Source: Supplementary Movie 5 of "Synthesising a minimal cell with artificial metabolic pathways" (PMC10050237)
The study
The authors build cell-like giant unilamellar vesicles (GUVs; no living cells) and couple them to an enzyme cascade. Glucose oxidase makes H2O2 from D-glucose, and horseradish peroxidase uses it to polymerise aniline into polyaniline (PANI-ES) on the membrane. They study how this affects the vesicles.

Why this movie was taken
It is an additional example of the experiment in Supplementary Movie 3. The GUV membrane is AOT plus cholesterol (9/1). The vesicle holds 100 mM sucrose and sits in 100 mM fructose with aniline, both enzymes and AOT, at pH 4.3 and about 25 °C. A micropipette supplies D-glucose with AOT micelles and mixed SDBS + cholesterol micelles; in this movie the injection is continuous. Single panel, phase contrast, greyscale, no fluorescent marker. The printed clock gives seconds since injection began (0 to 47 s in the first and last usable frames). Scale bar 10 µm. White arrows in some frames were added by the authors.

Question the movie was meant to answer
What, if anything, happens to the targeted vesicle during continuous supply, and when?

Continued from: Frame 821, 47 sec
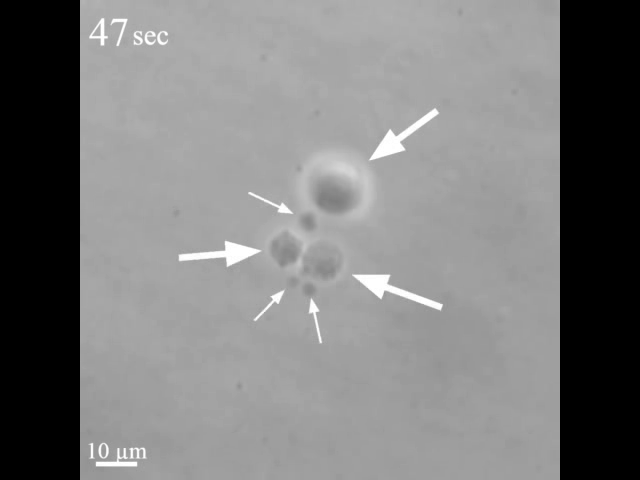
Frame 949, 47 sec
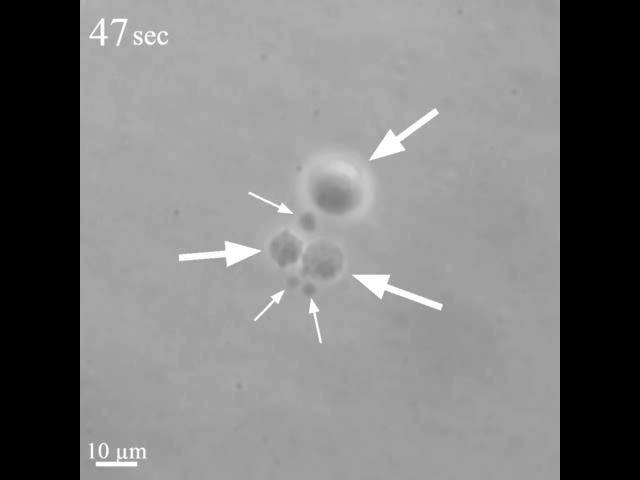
The divided vesicle shows no new behaviour: the clock stays at 47 s, and the daughters and loose specks keep their places. This is the same held instant, so it cannot show whether the daughters would stay apart, fuse or keep taking up AOT.

The final sizes do help choose between causes. If all six marked bodies came from the parent, treating them as spheres gives a combined volume roughly a quarter above that of the starting sphere and a membrane area roughly 70% above it. Water loss alone would have left less total volume, so extra membrane is the better explanation, probably AOT taken up from micelles. The apparent volume gain is what the authors' sucrose-fructose volume inflation should produce, but a few percent error in each diameter makes it only suggestive. A hidden reserve, such as extra bilayers or inner vesicles in the parent, is an alternative source of membrane, and the largest daughter's size comes from when it was last in focus at 40-42 s.

The middle daughter also carries an unmarked dark spot about 2 µm across on its edge, next to the small bodies. It could be another bud, an attached vesicle or a deposit.

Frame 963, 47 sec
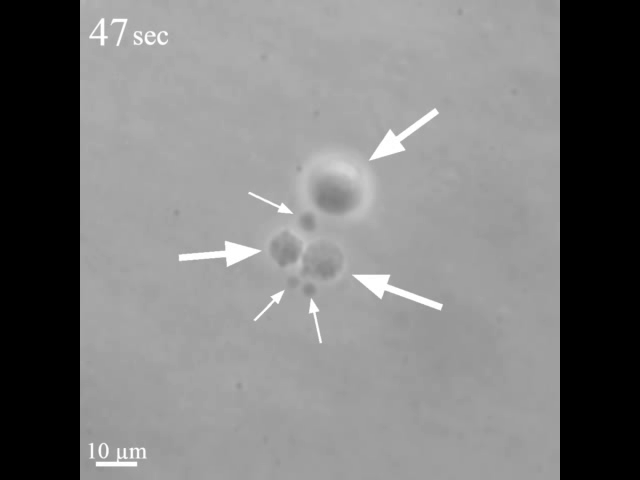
The divided vesicle shows no new behaviour: the clock still reads 47 s and neither the daughters nor the loose specks move, so this is the same held instant. It cannot show whether the daughters remain stable or AOT uptake continues.

The final state does show how unequal the division was. Treated as spheres, the largest daughter holds roughly 60% of the combined volume, the middle one about a quarter, the smallest main one about a tenth, and the small bodies the rest, if they are daughters. That unevenness is expected of a vesicle with no protein machinery to place a division site: lobe sizes would be set by how much spare membrane accumulates relative to volume, and by membrane curvature. Cholesterol is probably what lets lobes go on to divide: in related AOT vesicles carrying PANI-ES, adding it gives the membrane a negative spontaneous curvature, and the vesicles reproduce instead of only growing (PMC9224789). Why the later daughters are so small is less clear. PANI-ES or newly inserted AOT might expand the outer leaflet more than the inner and favour highly curved buds, but that is a guess this movie cannot test.

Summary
This cell mimic couples an external enzyme cascade to its membrane. Injected D-glucose should let glucose oxidase make H2O2, which peroxidase uses to polymerise aniline on the AOT bilayer. The polymer is thought to promote AOT uptake from micelles, while mixed micelles supply the cholesterol that lets such vesicles divide (PMC9224789). The sucrose-inside, fructose-outside design is meant to inflate the volume meanwhile. None of these chemical steps is visible here.

From 0 to 9 s the vesicle stayed a sphere of about 14-15 µm, with little spare membrane. Its outline narrowed by 12 s, and from 13 to 17 s a lobe emerged, suggesting that area had outpaced volume. Three compartments were suspected at 20 s and became distinct by 28-29 s. Changes of focus and tilt hid lobes in between, notably at 26 s. By 30 s the smallest of the three, about 7 µm, lay clear of the other two, and a satellite body of about 4 µm appeared near its former junction with the largest. The largest pulled clear of the middle one by 40 s. From 37 s a finger-like body grew in the cleft beside the middle sphere into a 3 µm one, and a 2 µm body followed at 45 s. At 47 s three main daughters and three small bodies formed a loose cluster, with no fusion seen.

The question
The movie answers clearly that the targeted vesicle deforms and divides during continuous supply, but only partly when each daughter seals off. The sphere at 0 s, the marked lobes at 20 s, the smallest daughter standing clear at 30-32 s and the fully parted daughters at 40-47 s show the sequence. Shape change begins around 13 s. The authors report two successive growth and division cycles at about 20 s, and smaller vesicles by about 47 s. At 20 s the frames show only overlapping compartments; separation becomes visible at 28-30 s for the smallest main daughter and by 40 s for the other two, when centre spacings exceed what touching spheres allow. Neck closure is never resolved, so sealing could have come earlier, as the authors conclude, and fine tethers may remain. Dependence on PANI-ES is untested here. In the paper's Movie 1, a pure AOT vesicle under a related supply elongates without dividing, which fits a role for cholesterol.

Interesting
1. The daughters need roughly 70% more membrane than the starting sphere, with perhaps a quarter more total volume. If AOT uptake supplied the membrane, both leaflets had to expand within tens of seconds, implying fast lipid flipping or transient membrane defects, while fructose and water entry could supply the volume. Confidence is moderate for the area and low for the volume, because defocus affects sizes and hidden membrane could contribute. Three-dimensional fluorescence imaging, a leaflet-specific quenching assay and glucose-free or enzyme-free controls would test it.

2. Division is very unequal, and the small bodies appear late, in the clefts between larger daughters. Similar small bodies appear between daughters late in Movie 2, so continued feeding probably makes daughters bud again, driven by spare area or leaflet imbalance, though passing particles remain possible. Confidence is moderate. Labelling the parent's membrane and contents before injection would reveal lineage and any remaining necks.

3. The smallest main daughter looks nearly smooth at 34-35 s, bumpy from about 38 s, and angular with rim spots at 47 s, just as the small bodies appear. This could mean unreleased buds, attached vesicles, polymer deposits or local stiffening, though focus contributes. Confidence is low; Raman mapping and fluctuation analysis would distinguish these.

